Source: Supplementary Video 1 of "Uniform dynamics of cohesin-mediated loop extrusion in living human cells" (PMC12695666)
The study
The authors label the two ends (anchors) of topologically associating domains (TADs) in living human HCT116 cells and track them in 3D, to study how cohesin, which extrudes DNA loops, affects their motion. RAD21, a cohesin subunit, carries a degron so that adding auxin degrades it.

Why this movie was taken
It shows example cells for one domain, L1, whose anchors are 345 kb apart. Top row: untreated cell. Bottom row: cell after 2 h in auxin. Columns, left to right: merge, zoomed merge, TetR-GFP11x16 (green; split GFP binding a TetO array at one anchor), CymR-2xHalo (magenta; JFX646 dye, binding a CuO array at the other anchor). Both reporters carry a nuclear localization signal. Spinning disk confocal z-stacks were taken every 30 s for 2 h; the paper's still images are maximum projections, but this is not stated for the movie. Clock in minutes:seconds. Scale bars 5 µm (merge) and 2 µm (zooms).

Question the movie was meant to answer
How do the positions of the two anchors relative to each other behave over time, with and without auxin?

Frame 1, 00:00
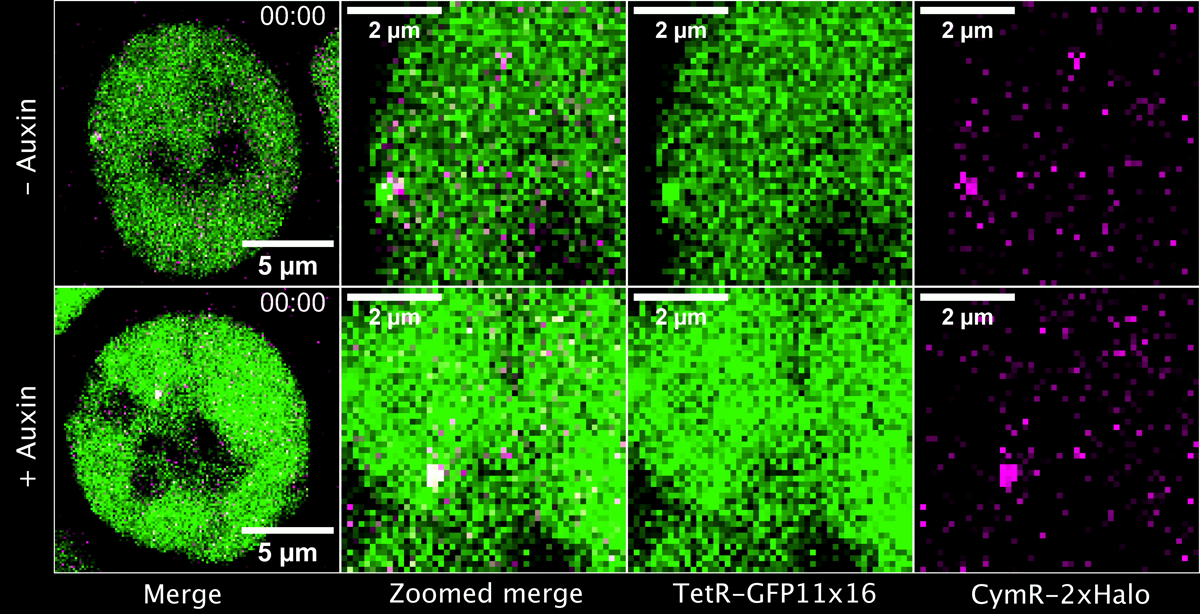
Each nucleus carries the two anchors of domain L1, 345 kb apart on the same chromosome, marked by TetR on one and CymR on the other. Cohesin is known from other work to extrude DNA loops until CTCF at domain boundaries halts it. This reels anchors together, and loops dissolve when cohesin is released. The chromatin fibre between them also fluctuates thermally, so proximity at one instant does not prove a loop. Comparing the untreated cell with one after 2 h of auxin asks how far cohesin constrains this motion; RAD21 loss is expected but not shown here.

Both nuclei look like intact interphase nuclei, with unbound TetR filling the nucleoplasm and largely excluded from dark regions, probably nucleoli. In the untreated cell, the locus lies at the nuclear edge, its TetR and CymR foci touching but offset by roughly 0.3 µm, so the anchors are close, though depth is not visible. In the auxin cell, CymR marks one anchor in the interior, beside a reporter-poor region. Its TetR partner cannot be picked out from the near-saturated free reporter, so the white overlap does not establish contact. The stronger TetR background probably reflects cell-to-cell expression differences, not cohesin loss.

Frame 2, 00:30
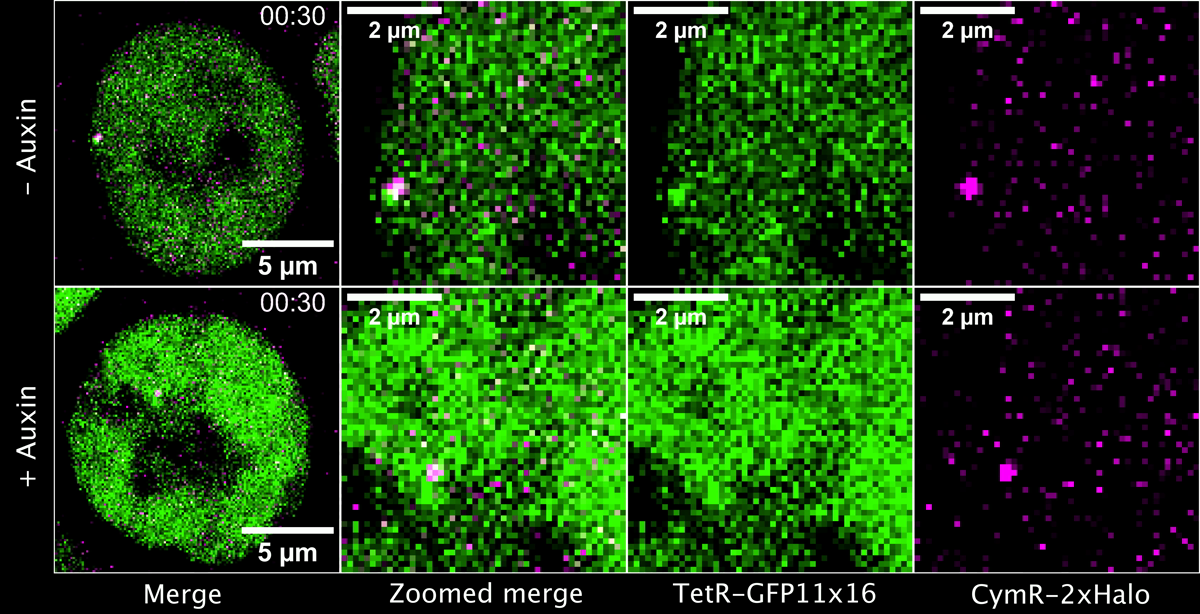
In the untreated cell, the two anchors of L1 stay together at the nuclear edge. Their TetR and CymR foci now overlap more, with the apparent offset falling from about 0.3 to 0.15 µm. That change is only one or two pixels, so thermal jiggling of the chromatin fibre or localization error could explain it. A cohesin-held loop is compatible with such persistent proximity, but two time points cannot show one.

In the auxin cell, the CymR-marked anchor barely moves in 30 s. With free TetR dimmer, a compact TetR patch now stands out about 0.4–0.5 µm from CymR, beside the reporter-poor region. It is a candidate for the partner anchor, which would make the pair close but separate; it could also be free reporter at that region's edge, so it needs to persist.

TetR background dims in both nuclei, which probably reflects photobleaching rather than cohesin loss.

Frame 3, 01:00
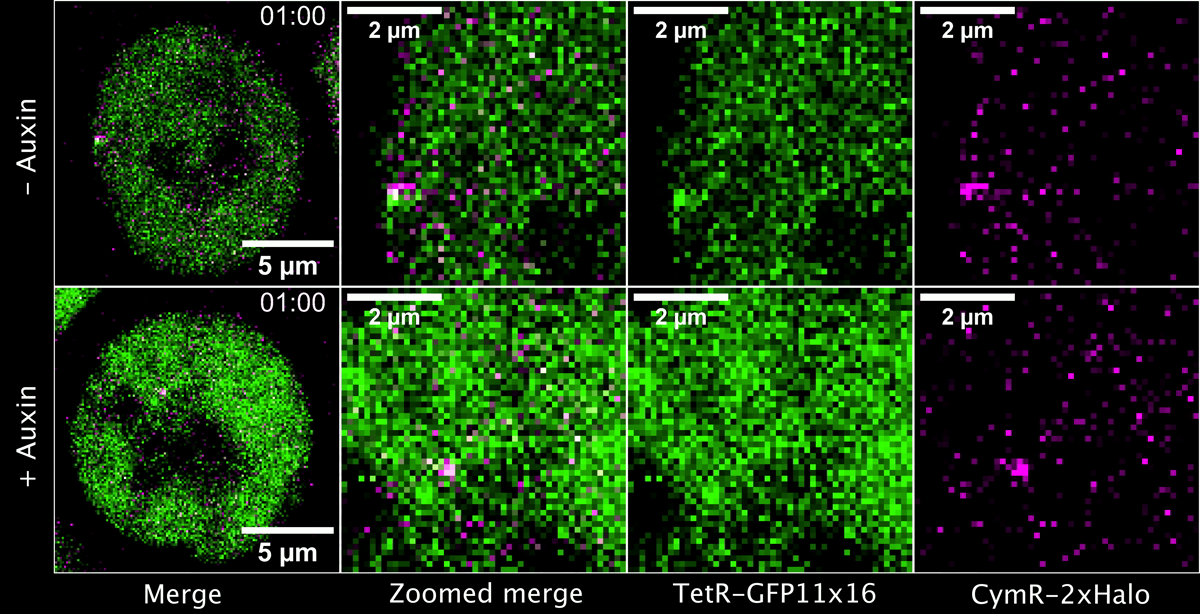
In the auxin cell, the two anchors of L1 are clearly separate. The compact TetR patch beside the reporter-poor region persists at almost the same place as the free TetR around it dims further, which strengthens the case that it is the partner anchor. CymR lies about 0.7 µm from it in projection. CymR itself has stepped by less than 0.2 µm since 00:30, so much of the apparent widening from 0.4-0.5 µm probably comes from TetR's elongated, partly saturated shape at 00:30, and a real parting of the anchors is not established. Thermal motion of the intervening fibre can hold them this far apart, and weaker cohesin constraint would allow it, but one spacing cannot show that.

In the untreated cell, the anchors remain paired at the nuclear edge, about 0.2–0.3 µm apart, so the earlier tightening looks like fluctuation rather than reeling in. The CymR focus is now stretched sideways; sparse photons, movement during the z-stack or partly separated sister copies are all possible.

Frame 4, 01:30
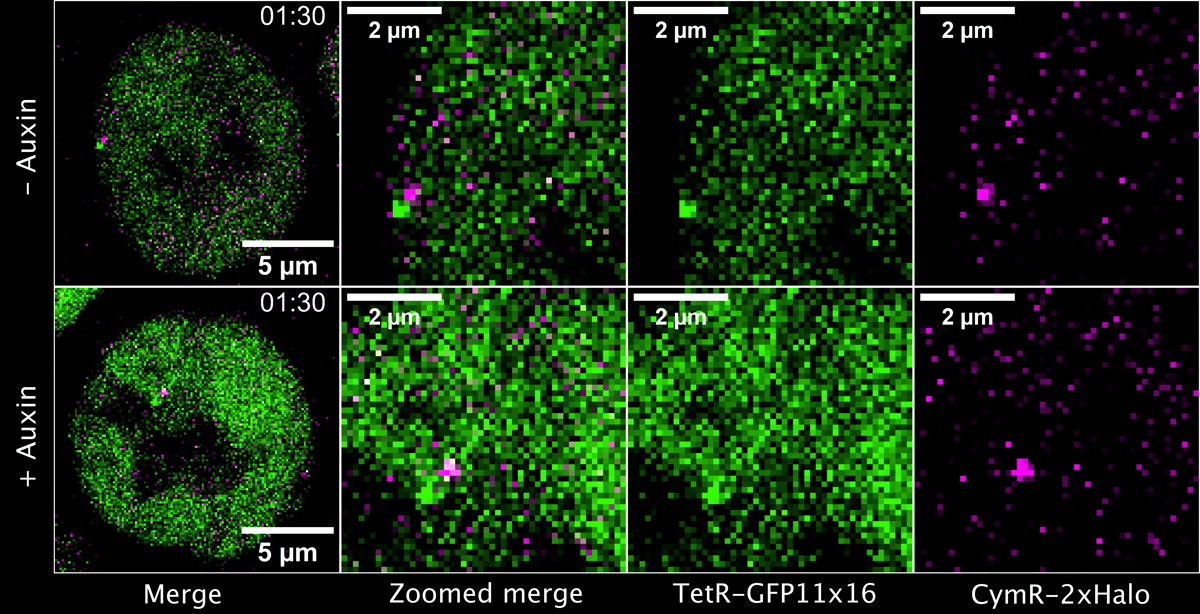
In the untreated cell, the two anchors of L1 loosen from each other while staying neighbours at the nuclear edge. TetR and CymR now form two compact foci that barely touch, and their projected gap has grown from about 0.25 to 0.35–0.4 µm. Both foci shifted together by about 0.2 µm along with the nuclear outline, so that shared part is probably nuclear drift; only the widening is relative motion. It is about one pixel, which thermal motion of the fibre or localization error could produce. A loop opening or shrinking is possible, but unproven. CymR's return to a compact focus argues against lasting sister separation as the cause of its earlier stretching.

In the auxin cell, the anchors hold their wider spacing, about 0.6–0.7 µm. The TetR patch stands out better against dimming free reporter, further supporting its identity as the partner anchor. The separation has therefore lasted through at least two time points, as it might in an unlooped fibre.

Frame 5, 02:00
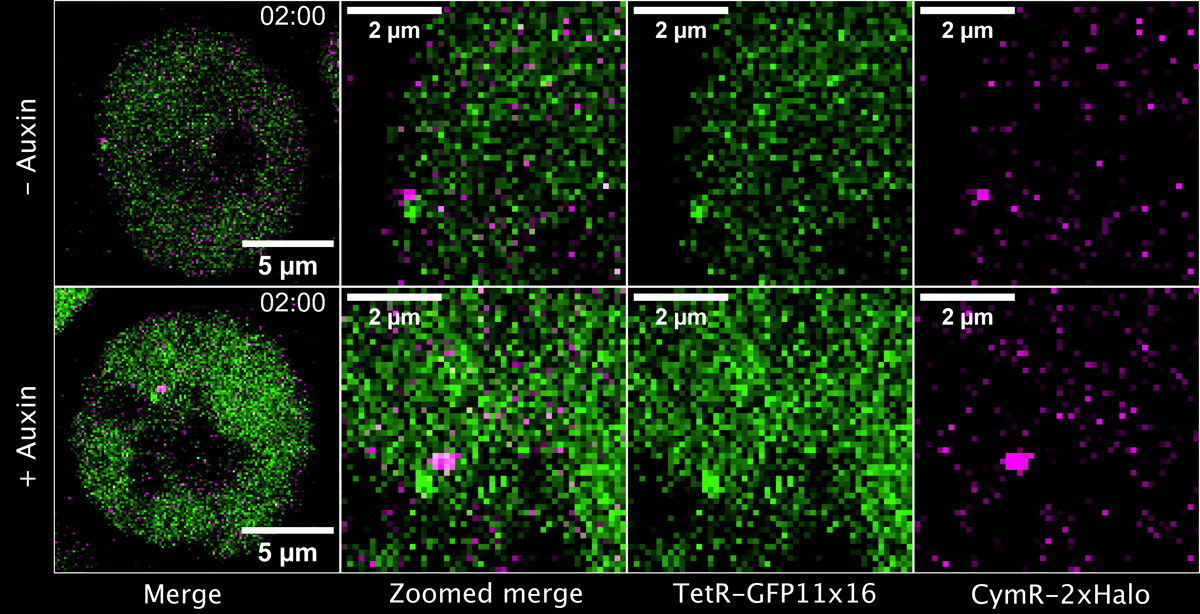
In the auxin cell, the two anchors of L1 now move as a pair. TetR and CymR both shift about 0.2 µm in the same direction, so their projected gap stays near 0.6 µm. Joint movement over 30 s probably reflects drift of the nucleus or of the surrounding chromatin, and it does not require a loop between the anchors. It also supports the TetR patch as the partner anchor, because it travels with CymR. CymR looks broader sideways, as it briefly did in the untreated cell, so noise or motion during the z-stack remains plausible.

In the untreated cell, the anchors change orientation more than distance. TetR moves about 0.25 µm inward from the nuclear edge while CymR hardly moves, leaving them about 0.35–0.4 µm apart. The loosening therefore did not continue, which fits a fluctuating fibre. TetR's focus is now weak, so its position is less certain. The untreated pair is still the closer one, but two cells over two minutes cannot tie that to cohesin.

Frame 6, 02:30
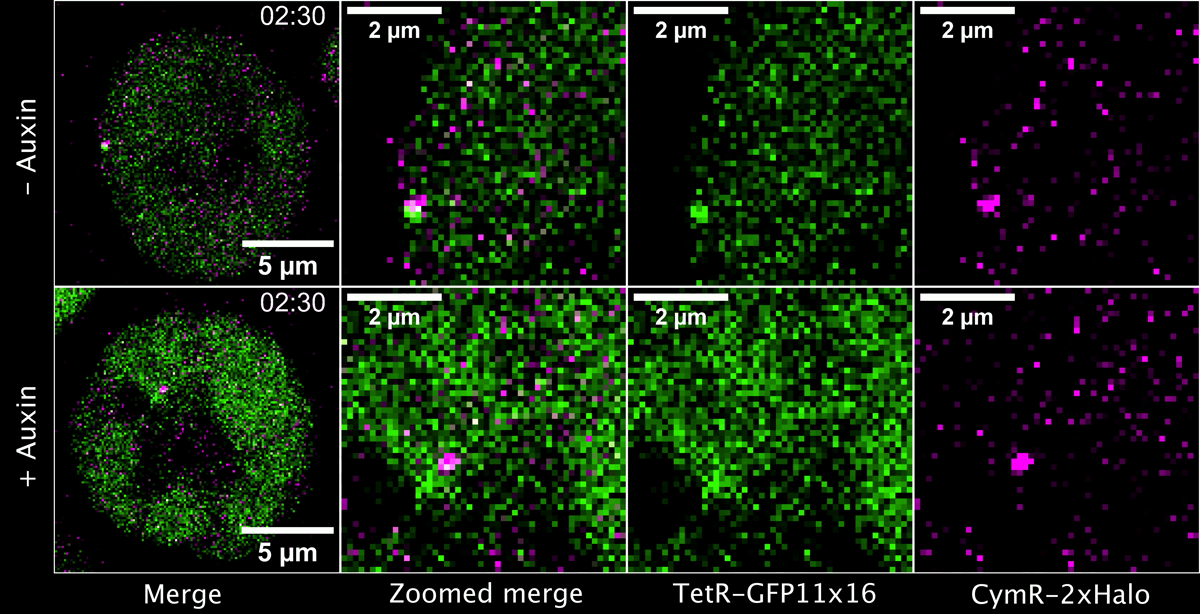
In the untreated cell, the two anchors of L1 come back together at the nuclear edge. CymR moves about 0.2 µm toward TetR, which stays almost still, so their projected gap falls from nearly 0.4 to about 0.2 µm and the foci overlap again. The loosening at 01:30 has thus reversed within a minute. Such back-and-forth is expected of a fluctuating fibre held within a short range, whether by cohesin or simply by its own connectivity; a two-pixel approach does not show loop extrusion.

In the auxin cell, the anchors probably keep their wider spacing of about 0.6–0.65 µm. CymR hardly moves and is compact again, so its broadening was transient. TetR remains enriched in nearly the same place but is more diffuse, merging with free reporter along the now sharper edge of the reporter-poor region. Noise or a shift in depth could explain this, but it makes the partner anchor's identity and position less certain than at 02:00.

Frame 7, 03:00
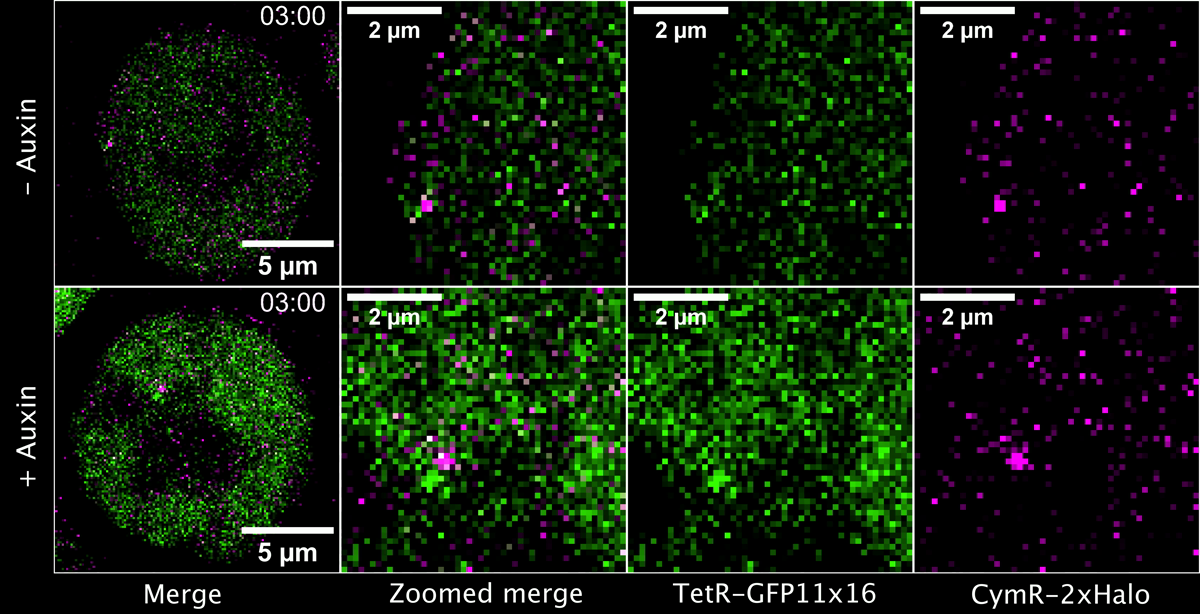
In the untreated cell, the spacing between the two L1 anchors becomes hard to read. TetR has broken up into a few scattered pixels at the nuclear edge, and CymR has shrunk to a small compact spot. Both anchors weakening together suggests fewer detected photons, from bleaching or a change in depth, rather than the anchors separating; brief loss of bound TetR is also possible. CymR shifts about 0.2 µm, but the nuclear outline moves the same way, so this is mostly drift. The residual TetR lies within about 0.2–0.4 µm of CymR, which neither extends nor reverses the approach at 02:30.

In the auxin cell, TetR condenses into a distinct focus again, almost where it was, so its diffuse look at 02:30 was probably noise or depth, and its identity as the partner anchor is firmer. CymR lies about 0.45–0.5 µm away. Each 30 s change is within a pixel, but the gap has shrunk from about 0.7 to 0.5 µm since 01:30, so a slow approach is likely. Slow thermal motion of the fibre is enough to explain it.

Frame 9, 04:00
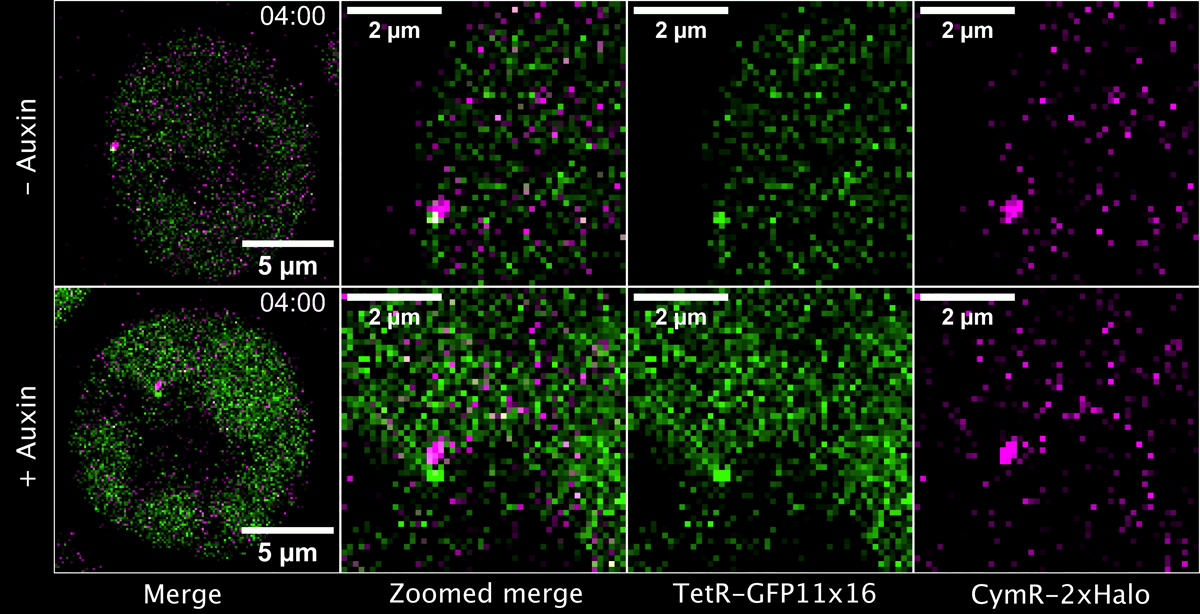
In the untreated cell, the two L1 anchors are still close neighbours at the nuclear edge. TetR regathers into a compact focus and CymR strengthens, so the faint signals at 03:00 were probably low photon counts or a depth shift, not lasting loss of TetR from its array. The measurable gap goes from about 0.35 µm at 03:30 to 0.2 µm now, within the range this pair has already explored. Both foci travel about 0.35 µm in the same direction as the nuclear outline, so the whole nucleus is drifting and the locus keeps its place at the edge.

In the auxin cell, the anchors settle at a closer spacing. Their gap is about 0.35 µm at 03:30 and 0.45 µm now, well below the 0.6–0.7 µm of the first two minutes. CymR moves by about 0.2 µm and TetR by rather less, and CymR is stretched toward its partner, though motion during the z-stack could do that. The pair has therefore closed part of its gap after auxin treatment, as thermal motion of the connecting fibre would allow. No contact is resolved, and a residual-cohesin loop cannot be excluded.

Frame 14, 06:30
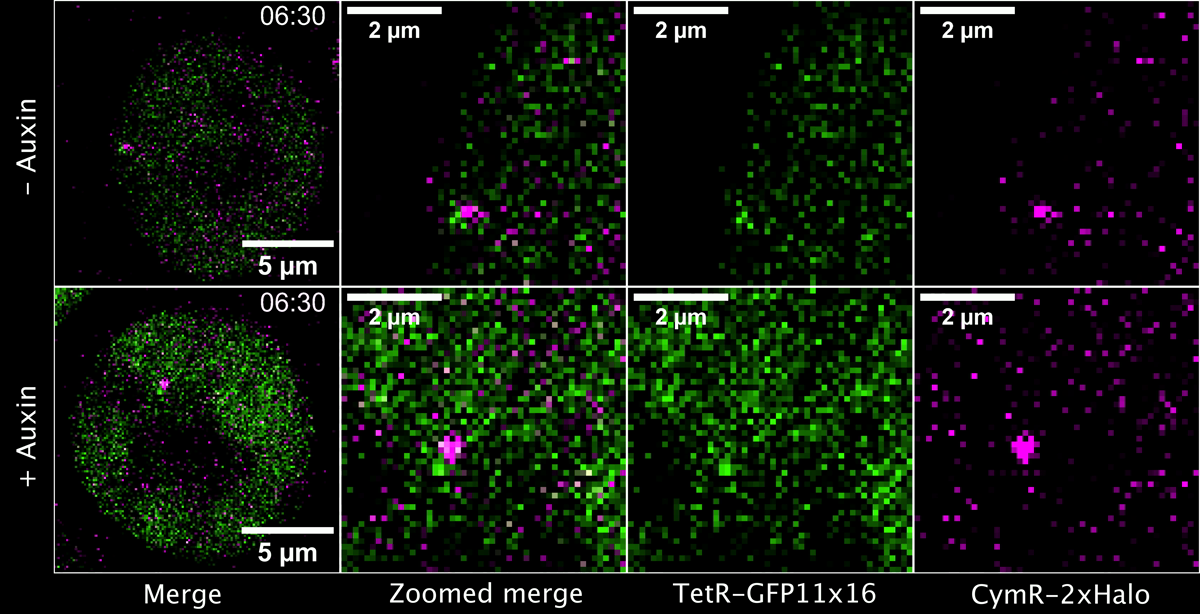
Over these two and a half minutes both L1 pairs fluctuate without a lasting approach or separation. In the untreated cell, the gap between the anchors moves back and forth between about 0.25 and 0.45 µm and ends near 0.35 µm. The pair also travels about 0.7 µm, but the nucleus moves with it, so the locus stays at its edge.

In the auxin cell, TetR and CymR remain partly overlapping neighbours, about 0.3–0.45 µm apart throughout. The differences between successive time points are about as large as the localization error for this dim TetR focus, so separate meetings and partings cannot be resolved. The closer spacing reached by 03:30 has therefore lasted, which means that neither the wide start nor the closer state is fixed. TetR's focus returns in every time point, making its identity as the partner anchor fairly secure.

The untreated pair is no longer consistently the closer one, as it seemed at 02:00: the two ranges now overlap. Any cohesin effect would therefore need longer tracks, depth and many more cells.

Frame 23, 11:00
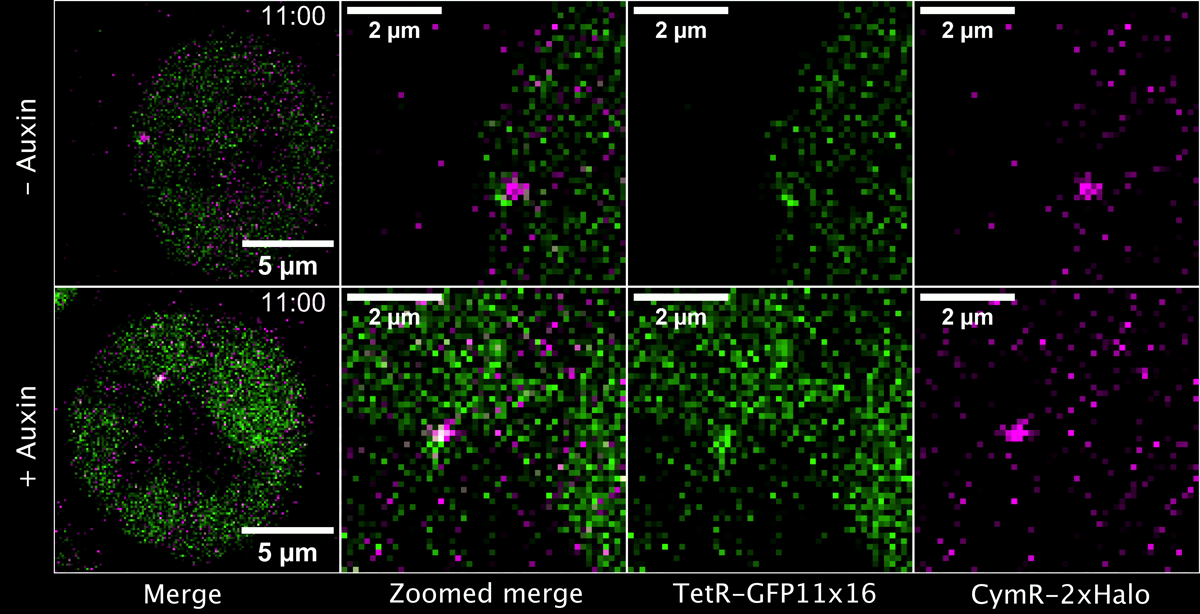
In the auxin cell, the two anchors of L1 stay close neighbours. Single time points give projected gaps from about 0.2 µm at 08:30–09:00 to 0.45 µm at 09:30, but TetR is diffuse at 09:00 and 09:30 and stretched at 11:00, and neighbouring time points together average about 0.3 µm throughout. These swings are close to the localization error, so they do not establish that the anchors met and parted. Steady proximity of this kind fits a short-range flexible fibre; a loop held by residual cohesin cannot be excluded. The nucleus turns by about 5° over the interval and carries both anchors with it, which leaves their gap unaffected.

In the untreated cell, the anchors stay neighbours, fluctuating between about 0.3 and 0.5 µm without progressive reeling in. The pair travels about 1 µm, but the nuclear edge moves with it, so this is mainly nuclear drift. The auxin pair now looks slightly closer, so a single moment of proximity is a poor guide to cohesin's presence.

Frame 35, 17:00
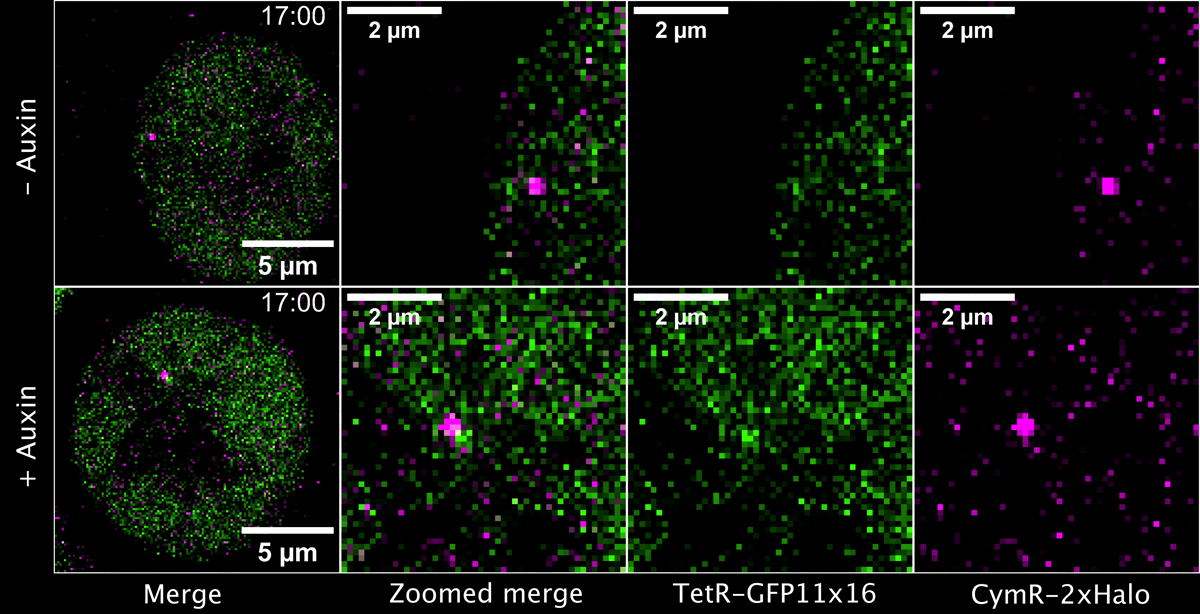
In the auxin cell, the two L1 anchors draw together until they nearly coincide. Their projected gap is about 0.3–0.4 µm up to 13:00 and then 0.05–0.2 µm from 13:30 to 16:30, with TetR and CymR largely overlapping. At 17:00 the gap is roughly 0.3 µm, with TetR on a different side of CymR than at 11:00. TetR is indistinct at 14:00 and faint at 15:00, but combining neighbouring time points still places its focus on CymR, so the close state lasts about three minutes. It is reached two hours after auxin was added, so either the bare fibre can bring the anchors together, or some cohesin remains; the movie does not separate these. Unseen depth could also hide part of the distance. The nucleus continues to turn, by about 7°, which moves both anchors without changing their gap.

In the untreated cell, the anchors fluctuate between about 0.3 and 0.55 µm, again without steady reeling in. At 17:00, TetR is barely above free reporter, but its best candidate, at the nuclear edge about 0.5 µm from CymR, matches the offset at 16:30. A modest widening is therefore likely.

